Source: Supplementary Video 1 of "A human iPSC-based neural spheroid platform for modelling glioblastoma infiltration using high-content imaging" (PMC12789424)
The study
The authors culture patient-derived glioblastoma cells (lines GBM1 and GBM20) or non-tumour human neural stem cells (NS17) with spheroids of human iPSC-derived, NGN2-induced cortical-like neurons that extend axons over laminin, and measure cell motility and spheroid infiltration.

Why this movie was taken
It is the GBM1 with-axons condition of the live imaging assay; a matching movie shows GBM1 alone on laminin without axons. No drug is mentioned. Cells are unlabelled and imaged by label-free phase imaging (Livecyte), so grey level is not a fluorescent marker. Coloured outlines are the software's cell masks; the meaning of individual colours is not stated. Single panel; the paper places the neural spheroid at the right side of the field, with axons extending from it. Images were taken every 15 min for 24 h; the printed clock runs from 00:00 to 23:59, read as h:min. No scale bar is visible in the frames shown.

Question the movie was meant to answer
How do GBM1 cells move over 24 h in the presence of axons, and does their movement have any preferred direction or relation to the axons or spheroid?

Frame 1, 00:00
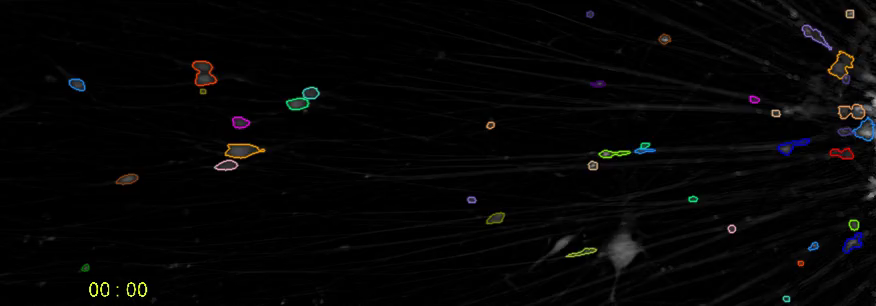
A spheroid of NGN2-induced human neurons sits at one edge of this culture and sends axons out over laminin, and GBM1 glioblastoma cells share that substrate. The axons fan out from the spheroid, some apparently bundled, and run roughly parallel farther out, where they thin toward the limit of detection. In the brain, glioblastoma cells infiltrate along white-matter tracts. They generally grip laminin through integrins and pull the nucleus and cell body forward with actomyosin, while aligned fibres can guide them by contact. Neurons may add adhesive or secreted cues. The experiment asks whether axons merely set an axis of movement or also bias cells toward the spheroid.

At time zero, a loose group of compact or slightly elongated cells, probably GBM1, lies among the distal axons, far from the spheroid. Some touch in pairs, which could be neighbours or recent daughters. Several are already stretched roughly along the axons, suggesting but not proving guidance. Nearer the spheroid, masked objects are mixed: elongated ones on axon bundles could be tumour cells or emigrating neurons, and the smallest may be axonal swellings or debris. A large, branched, unmasked cell among the axons is also unidentified. Without labels, phase contrast reports mass and thickness, not identity, and one frame cannot show direction.

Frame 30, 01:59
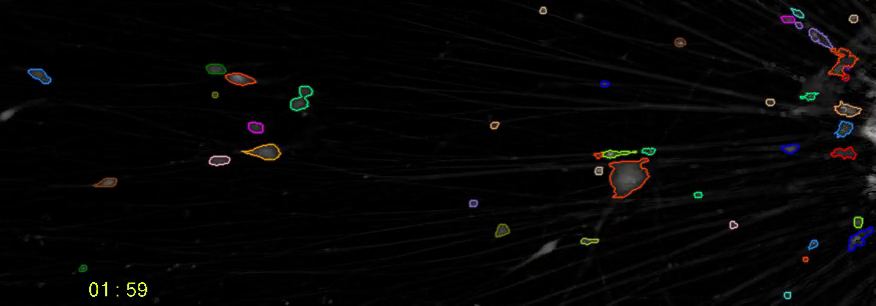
The presumed GBM1 cells are crawling, and the axons seem to set an axis for many of them without imposing one direction. In the distal group, the largest cell and a smaller neighbour move toward the spheroid, while three others move away. The largest cell begins with a thin point on its spheroid-facing side and ends with a rounded front and tapered rear. This fits a body advancing behind a leading process, probably through actomyosin contraction and rear release. One touching pair elongates and partly separates, its spheroid-side member moving farther; the other pair barely shifts. No division is visible.

The large unidentified cell is the exception: it moves steadily across the axons, loses its branched outline and trails a thin tail. Axon alignment is therefore not an absolute constraint; a large, broadly adherent cell may span several axons and pull on laminin between them. Many of the smallest objects hardly move, favouring axonal swellings or debris. Two hours show mixed directions, too little to establish attraction to the spheroid.

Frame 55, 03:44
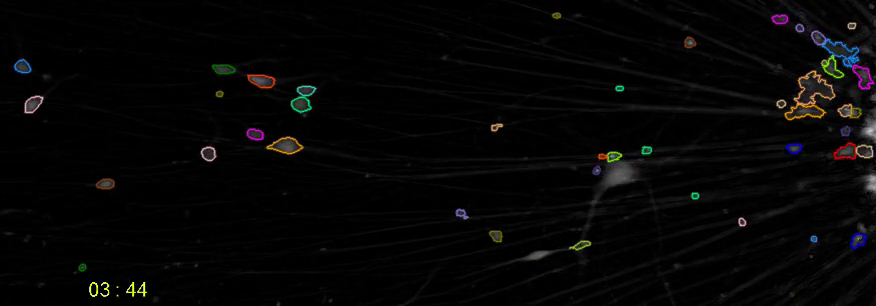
The distal GBM1-like cells keep crawling along the axon axis, and more of the movement now heads toward the spheroid. The largest cell and its elongated neighbour continue that way at a steady pace, evidence of persistent polarity. The largest cell is now pointed at both ends, probably with a leading process forward and a rear still attached. A cell entering from the far edge also heads inward. Two others still drift outward and become rounder, one slowing after an early run; the touching pair stays put. Several small objects riding on axons also creep inward, while others, probably stuck to laminin, stay put. The axon mesh itself may therefore be sliding toward the spheroid and carrying slow cells, so this is not yet evidence of attraction.

The large unidentified cell has stopped crossing beside an axon bundle. It slips back slightly and again shows long, thin branches, perhaps anchored to axons or laminin. A nearby spindle cell hardly travels but turns closer to the axon direction, consistent with contact guidance. Beside the spheroid, broad, thin cells probably ruffle and spread, but their faint edges make the masks unreliable. No division is visible.

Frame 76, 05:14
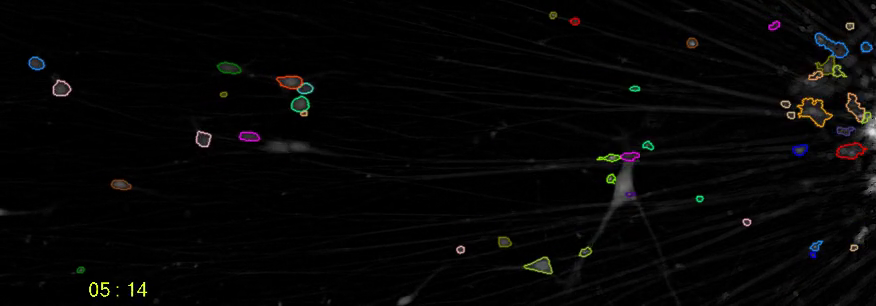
The largest GBM1-like cell appears to stop migrating and divide. Its spindle draws in to a compact, dense body by 04:14, still trailing a thin outward process. By 04:44 two adjoining bodies lie in its place along the axons, and by 05:14 they have flattened but remain close. This rounding and splitting fits mitosis, though no chromosomes are visible. In other adherent cells, retained processes and adhesions help orient the spindle, so axon-aligned adhesion probably set this division axis.

Its elongated neighbour keeps heading toward the spheroid and meets the stationary pair. Three cells farther out also move inward, one crossing the axons somewhat, while two others barely progress along them. Inward movement is now commoner, but attraction remains unproven.

The large unidentified cell stays anchored at the bundle and narrows across the axons, suggesting tension between its attachments. The nearby spindle cell broadens to a triangle, weakening its earlier alignment.

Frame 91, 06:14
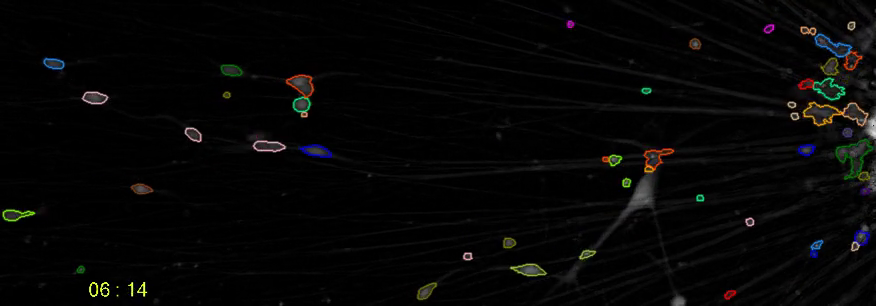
The two presumed GBM1 daughters repolarize after division and separate along the axons, strengthening the mitosis reading. They remain close at 05:29, lengthen into spindles by 05:44, then open a clear gap as the inner sister moves toward the spheroid and the outer one stays nearly in place. Rebuilt adhesions and actomyosin polarity probably drive this; unequal movement shows that sisters need not migrate equally.

Three cells at the far side lengthen and travel inward, one especially fast, and another enters from the far edge with a thin process pointing inward. However, one cell beyond the daughters moves outward. The elongated neighbour stalls where it met the stationary pair: from 05:29 it and the smaller member of that pair share one larger, triangular outline, so the two cells probably overlap. An inward bias is growing, but not universal.

The large unidentified cell shifts spheroidward. Its upper end slides along the bundle while its lower process stays attached and stretches, suggesting traction against a retained anchor. The triangular cell near it becomes a spindle along the axons again, so its earlier misalignment was temporary.

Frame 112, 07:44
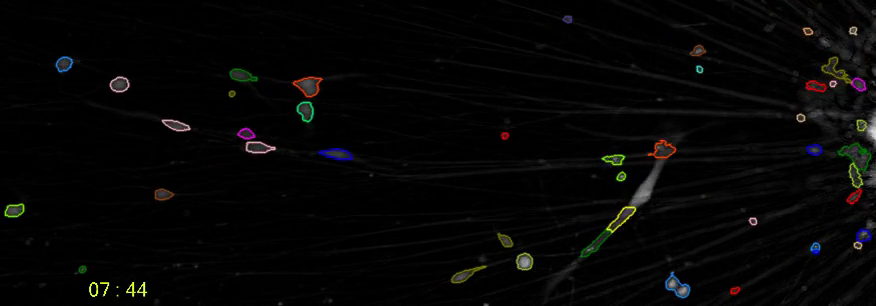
The culture now shows a second probable division: a dense, round cell below the large unidentified cell enters the field, stays compact through 07:29, and is two adjoining bodies by 07:44. The nearby spindle cell rounds into a bright sphere within about 30 minutes, so it is probably entering mitosis too, although detachment could look similar. Neither cell's identity is certain.

The thin strand linking the large cell to the dividing one is gone by 07:14. Either cell could have owned and retracted it, so my retained-anchor reading may apply only to the thicker process. The large cell then narrows along its remaining axis, still oblique to the axons.

Among the distal GBM1-like cells, the inner sister keeps moving toward the spheroid while the outer one drifts back. Three cells farther out also move inward, two rounding as they go, but two along the sisters' axon path move outward. The same tract therefore carries opposite polarities, favouring contact guidance over a uniform pull.

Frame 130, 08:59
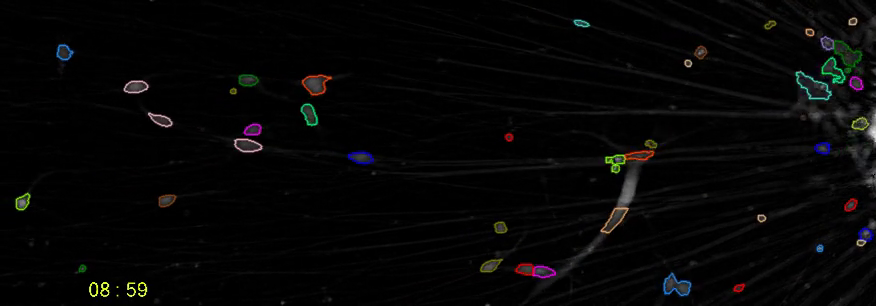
The dense sphere beside the large cell was indeed mitotic: it becomes two bodies by 07:59, so detachment is ruled out. The daughters first lie steeply across the axons, then elongate and swing into near-alignment with them by 08:59, still touching. Here axons or neighbouring adhesions probably orient the daughters as they respread, rather than fixing the initial division axis. The earlier dividing pair also flattens but stays joined, so separation is slower than for the distal sisters.

The large cell's ruffled upper end condenses into a narrow foot along the axon bundle and slides slightly away from the spheroid, while the thick body shifts toward that foot and its lower process remains extended. This suggests adhesion at both ends, with the bundle shaping one contact.

Among distal cells, the leading one on the shared tract continues inward while two behind it move outward. Other outer cells creep inward, and one drifts across the axons, so polarity remains individual.

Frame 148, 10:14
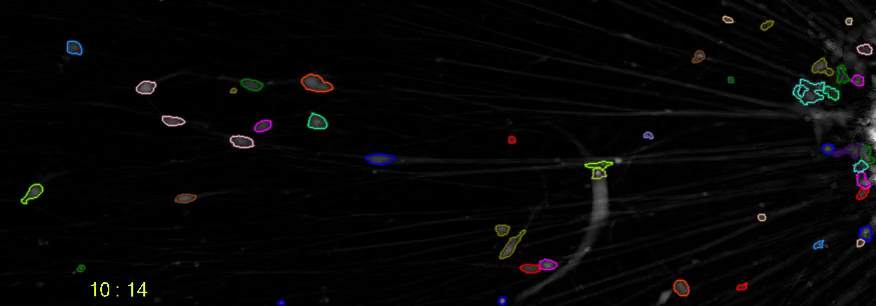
The large unidentified cell now swings sideways as though hinged on its lower process. Its upper foot slides steadily along the axon bundle, away from the spheroid, while the distal part of the process barely shifts, so the thick body turns from oblique to nearly perpendicular to the bundle. One bright granule travels with the foot; another stays on the bundle as the foot passes, and is probably an axonal swelling. Adhesion turnover at the foot, against a lasting lower anchor, could explain this.

Most distal GBM1-like cells creep inward past objects that stay fixed, so this is not stage drift. The leading cell lengthens along its tract, but of two neighbours behind it one still moves outward. The inward bias strengthens without proving attraction.

A cell near the joined, axon-aligned daughters turns obliquely and extends a process beside a thin off-axis strand, possibly a local guide. The lower-edge daughters begin to part. No new division is visible.

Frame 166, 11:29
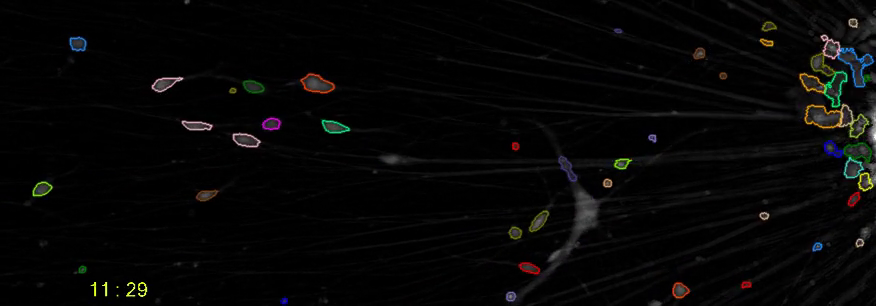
The distal GBM1-like cells now polarize inward more uniformly. Several lengthen and advance with pointed, spheroid-facing ends, the leading cell keeps to its tract, and a few cells barely move. None travels clearly outward, while nearby small objects stay fixed. Axon guidance plus persistent polarity could explain this; a spheroid cue is possible, but without the axon-free comparison it remains unproven.

The large unidentified cell gives up its broad foot on the bundle. The foot thins between 10:29 and 10:59, leaving a slender process obliquely across the bundle, while the thick body draws back and becomes angular. Local adhesion loss followed by actomyosin contraction probably redistributes tension toward its remaining attachments.

The obliquely turned cell moves across the axon direction along the off-axis strand, strengthening that strand as its guide. Beside it, the joined daughters separate: the inner one shifts against the large cell's lower process, where a dense bulge probably marks their overlap, while its sister stays behind.

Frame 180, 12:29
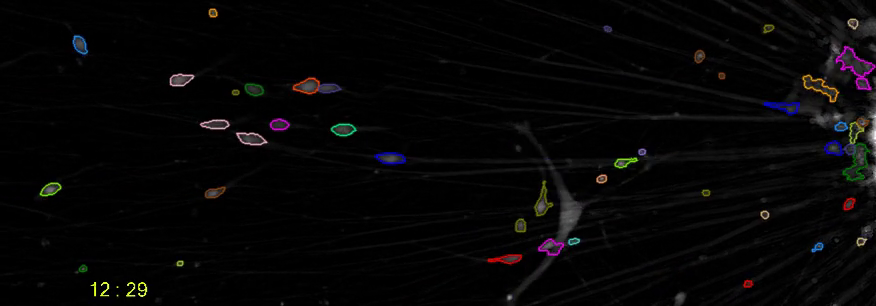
The inward movement among the distal GBM1-like cells continues, but individual cells still set their own pace. Several advance along the axons, while the former leader, now a spindle on its tract, stalls. Behind it, the body in which an elongated cell and a small stationary cell have overlapped since about 05:29 tapers at both ends by 12:14. At 12:29 a small, dim cell emerges on its inner side. No rounding precedes this, and the outer cell is no smaller than it was before the two met, so the hidden neighbour has probably slid out; division is unlikely.

The large unidentified cell shifts its body away from the spheroid and straightens. Its upper process now ends thickly beyond the axon bundle, while its lower arm persists. Traction between these contacts probably moves the body, so the earlier retreat from the bundle was temporary.

Beside it, the obliquely turned cell advances across the axons behind a new thin process. The separated daughters polarize differently: the outer one elongates and crawls away from the spheroid, while the inner one stays against the large cell, perhaps held by contact.

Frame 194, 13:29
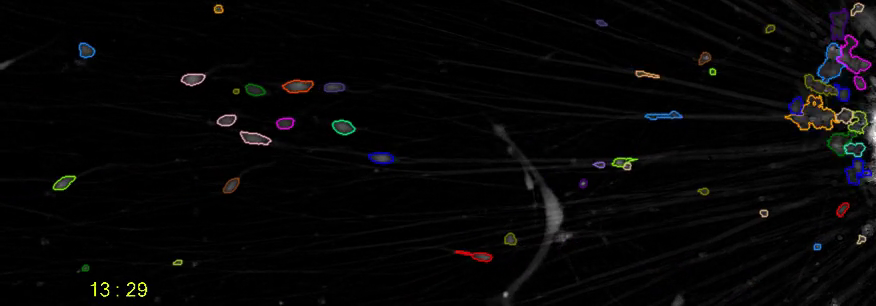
The distal GBM1-like cells still drift mainly toward the spheroid, but polarity stays reversible: the former leader backs outward along its tract while several cells farther out advance. Another enters from the far edge with an inward-pointing process. The overlapped pair finishes parting: the outer, larger cell lengthens and backs outward while the small inner one edges forward. The outer cell keeps its full size, so two neighbours with opposite polarities are leaving each other, rather than new sisters separating.

The large unidentified cell bows away from the spheroid as its upper end and body shift outward while its lower end barely moves, consistent with unequal adhesion and continued traction. The obliquely turned cell thins and slides up beside its upper arm, so the large cell may now be guiding it. The outer daughter continues outward behind a thin process; its sister becomes hard to separate from the large cell.

Beside the spheroid, a tapered body gives way to a broad, irregular margin, probably spreading and ruffling, although overlapping cells merge the masks.

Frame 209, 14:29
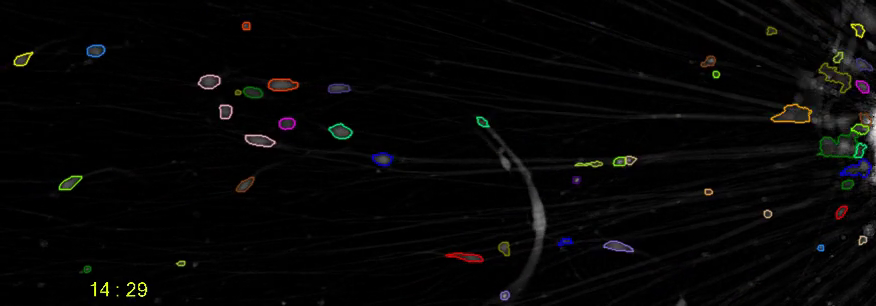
The daughter that had become hard to separate from the large unidentified cell now appears to leave it. A thick bulge on the large cell's spheroid-facing side becomes a separate triangular cell by 13:44, then lengthens into a thin spindle along the axons and moves quickly toward the spheroid. Its probable sister creeps outward behind a long process, so the pair carries opposite polarities on parallel axons. Contact with the large cell was therefore a temporary hold, perhaps released as a new front formed on the axons.

The large cell's body and upper end shift farther outward while its lower end stays put, favouring a lasting lower anchor. The obliquely turned cell climbs its upper arm, strengthening that arm as a guide.

Distal GBM1-like movement stays mixed: several cells move inward, including the newcomer, but one backs outward, one crosses the axons and several nearly stall. Beside the spheroid, wedge-shaped margins fluctuate without clear net advance, probably ruffling.

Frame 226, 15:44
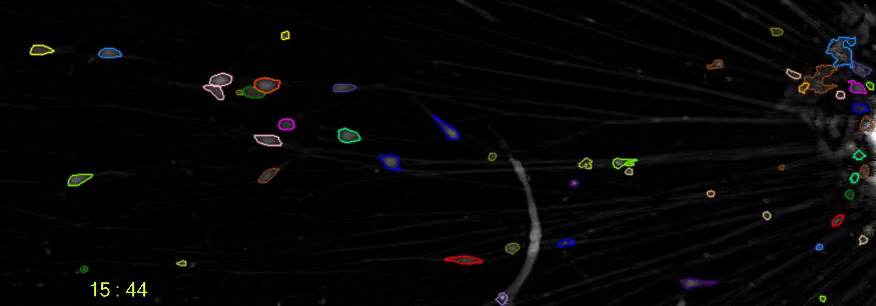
The large unidentified cell is losing its upper foothold just as the obliquely turned cell leaves that arm. The smaller cell slides outward along it, is clear by 15:14, then becomes a teardrop with a long process pointing away from the spheroid. The arm persists until about 14:59, then retracts quickly to near the axon bundle while its lower arm holds. Adhesion failure followed by contraction would explain this; the departing cell may have loosened the contact, but coincidence is possible. The arm was a temporary guide.

The released daughter keeps moving toward the spheroid side, but angles across the local axon fan behind a thin process, so axons do not strictly confine it. Its probable sister now stalls.

Most distal GBM1-like cells edge inward, the outermost extending a spheroid-facing process. One moves outward against a neighbour, and another crosses the axons to touch a second cell. Thus inward bias and individual reversals coexist. Beside the spheroid, margins fluctuate without clear net advance.

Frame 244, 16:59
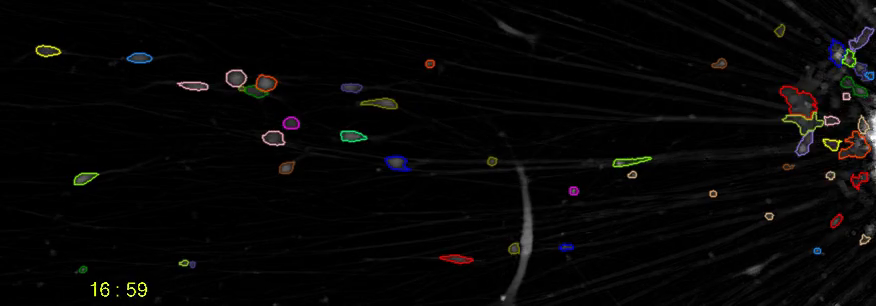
The obliquely turned cell completes its turn: it follows its long leading process outward, curves off the oblique strand and by 16:59 lies nearly along the axons, speeding up as it aligns. Regaining a continuous axonal path probably lets traction act along one axis.

The released daughter also swings into line with the local axon fan and approaches the spheroid until 16:44, then slips back slightly, so its earlier cross-axon angle was temporary. Opposite travel along axons again favours guidance without a fixed direction.

The distal cell that crossed to touch another becomes a spindle and backs outward, while its partner edges inward and rounds up. This resembles contact inhibition of locomotion; the rounding could precede division. Most other GBM1-like cells creep inward.

The large unidentified cell straightens as its body shifts outward, probably redistributing tension after losing its upper foothold. A second broad, unmasked cell enters across the axons. The spheroid margin fluctuates without clear net advance.

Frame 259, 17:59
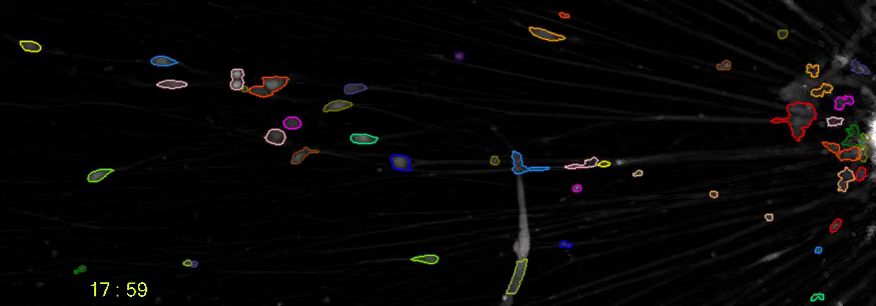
A fourth probable division splits the distal GBM1-like cell that had been rounding up: it stays dense and spherical through 17:44, then becomes two touching bodies by 17:59. Its rounding was therefore mitotic, weakening my contact-inhibition reading, although its former partner keeps moving outward. The daughters lie across the axons, unlike the first distal pair, so axon alignment does not always fix the division axis.

Around them, polarity is mixed: several cells creep inward, while the formerly oblique cell travels farthest, outward along the axons. The stalled probable sister beside the large unidentified cell resumes outward movement too. The large cell's thick body gathers toward its lower end and its upper arm thins, probably as contractility shifts mass toward that anchor.

The second broad cell narrows into a spindle along the local axon fan and heads toward the spheroid, so its crossing posture was temporary. At the spheroid, a broad margin sends a long wedge across axons, then retracts it within an hour, suggesting unstable adhesion.

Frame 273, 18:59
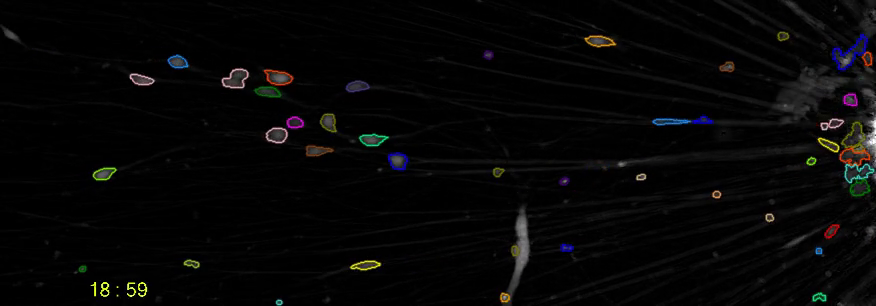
The large unidentified cell gives up its upper arm. The arm still reaches the axon bundle at 18:14, then shortens steadily into a blunt, tapering tip by 18:59, while the thick body and lower end stay put. Adhesion loss at the bundle followed by contraction toward the lasting lower anchor would explain this.

The two fastest spindles run in opposite directions at similar speeds: the probable sister of the released daughter moves outward, and the second broad cell heads toward the spheroid. Axons therefore support rapid travel either way.

Among the distal GBM1-like cells, several edge inward, but the dividing cell's former partner keeps moving outward and the outermost cell reaches the far edge. Another turns from along the axons to across them as it shifts sideways, so alignment is reversible. The new daughters flatten without separating.

At the spheroid, the broad margin again briefly spans axons and retracts without clear net advance.

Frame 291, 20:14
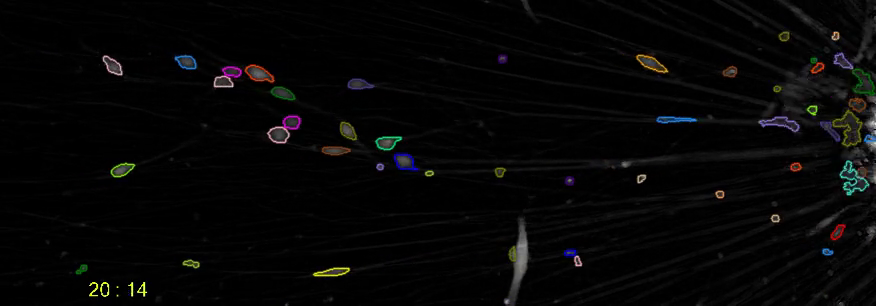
The GBM1-like cells keep making separate polarity choices on shared axons. Several distal cells edge inward, the outermost tracked one most clearly along the axons and another down an oblique strand. The compact cell at the inner end of the group stalls until about 19:59, then points a short process along its tract toward the spheroid, probably starting a new front. The dividing cell's former partner keeps moving outward, and another outward mover closes on the new daughters, which become more distinct but stay touching.

The released daughter, a thin spindle with a long forward process, slides steadily up the axon fan and is now close to the spheroid. Its probable sister does the opposite, running outward until 19:14 and then slowing sharply. The second broad cell briefly broadens, then advances inward. Speed is therefore episodic even on axons.

The large unidentified cell's upper tip retracts a little further while its lower end holds. A bright process enters across the axons at 20:14, owner unknown. At the spheroid, one lobe now stretches along an axon bundle, perhaps a steadier foothold than its earlier cross-axon wedges.

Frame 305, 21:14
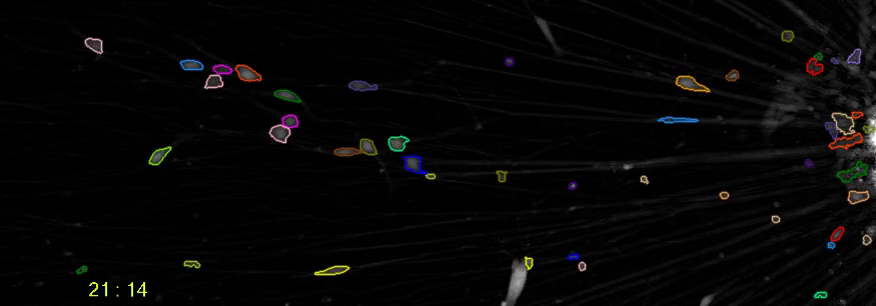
The released daughter reaches the spheroid margin at about 20:59, the one cell followed all the way there. It came along the axon fan as a spindle, and by 21:14 shortens into a compact body against the margin, probably losing its elongated polarity as it meets dense cells. Whether it then enters is hidden by overlap, and its identity as GBM1 is uncertain.

The large unidentified cell collapses its upper arm: the tip withdraws quickly until about 20:59, then slows, while mass gathers into a blunt trunk whose lower part runs out of view. Contraction toward a surviving lower adhesion remains the likeliest cause.

Distal GBM1-like cells still choose polarity individually. The fastest runs inward along an oblique strand, and others creep inward, one closing on a slower spindle. The inner-end cell advances but broadens. However, the outermost cell moves outward and across the axons, while another outward mover reaches the still-touching daughters, which also shift outward, perhaps displaced by contact.

The second broad cell keeps advancing along the fan. The bright process of 20:14 belongs to a cell now entering obliquely across axons behind it. The spheroid's lobe is lost into a faint, broad wedge, weakening my steadier-foothold reading.

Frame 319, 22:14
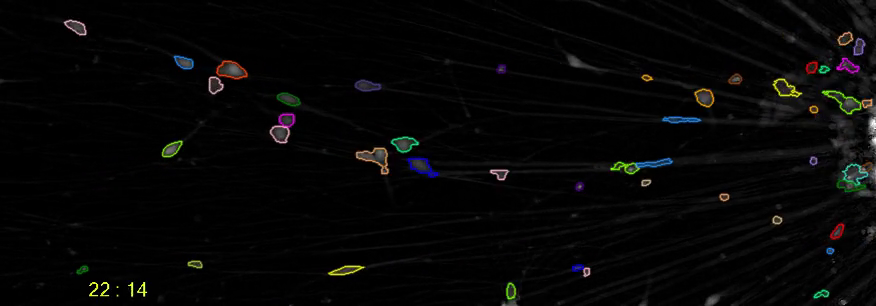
The second broad cell halts its run along the axon fan and rounds up: its spindle shortens after 21:29 into a compact body by 22:14, slightly off its earlier line. This could precede mitosis or follow rear release, so it needs a later frame. The cell that entered obliquely does the reverse, moving inward as it passes from a steep spindle through a triangle to a body with a long process along the axons toward the spheroid, probably a contact-guided new front.

The lower spindle, the probable sister of the released daughter, reverses. After running outward and stalling, it grows a long spheroid-facing process and moves inward from about 21:29, so direction on the same axons can flip within one cell.

The large unidentified cell withdraws almost completely past the lower edge, by continued contraction toward an anchor out of view or by crawling away.

Distal GBM1-like cells stay divided. The cell on the oblique strand and the inner-end cell advance, the latter regaining a pointed front along its tract. The outermost cell continues outward and across the axons, while the outward mover overlaps one probable daughter, so contact has not stopped it.

At the spheroid, the faint wedge fades without net advance.

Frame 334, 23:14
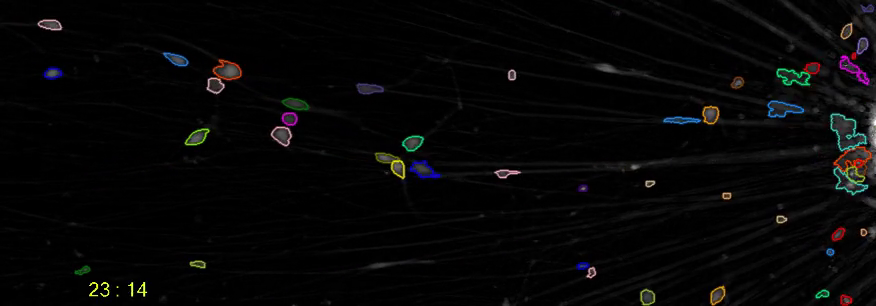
The compact second broad cell does not divide: it stays single for the hour, becomes slightly angular and shifts a little across the axon fan. This weakens the mitosis reading and makes loss of polarity, or release of its rear, a likelier reason for its halt. The cell that entered obliquely finishes its turn instead, advancing inward as its triangular body becomes a spindle along the axons, consistent with contact guidance taking over its polarity.

Distal GBM1-like cells still pass in opposite directions. The oblique-strand cell, the lower spindle and a newcomer from the far edge move inward, while the outermost cell runs outward, now realigned with the axons, and another creeps outward. Several compact cells barely move, and the inner-end cell broadens and nearly stalls, so its pointed front did not sustain a run. Inward bias remains, without a uniform pull.

At the spheroid, faint margins flicker without clear net advance, and overlap makes their masks unreliable.

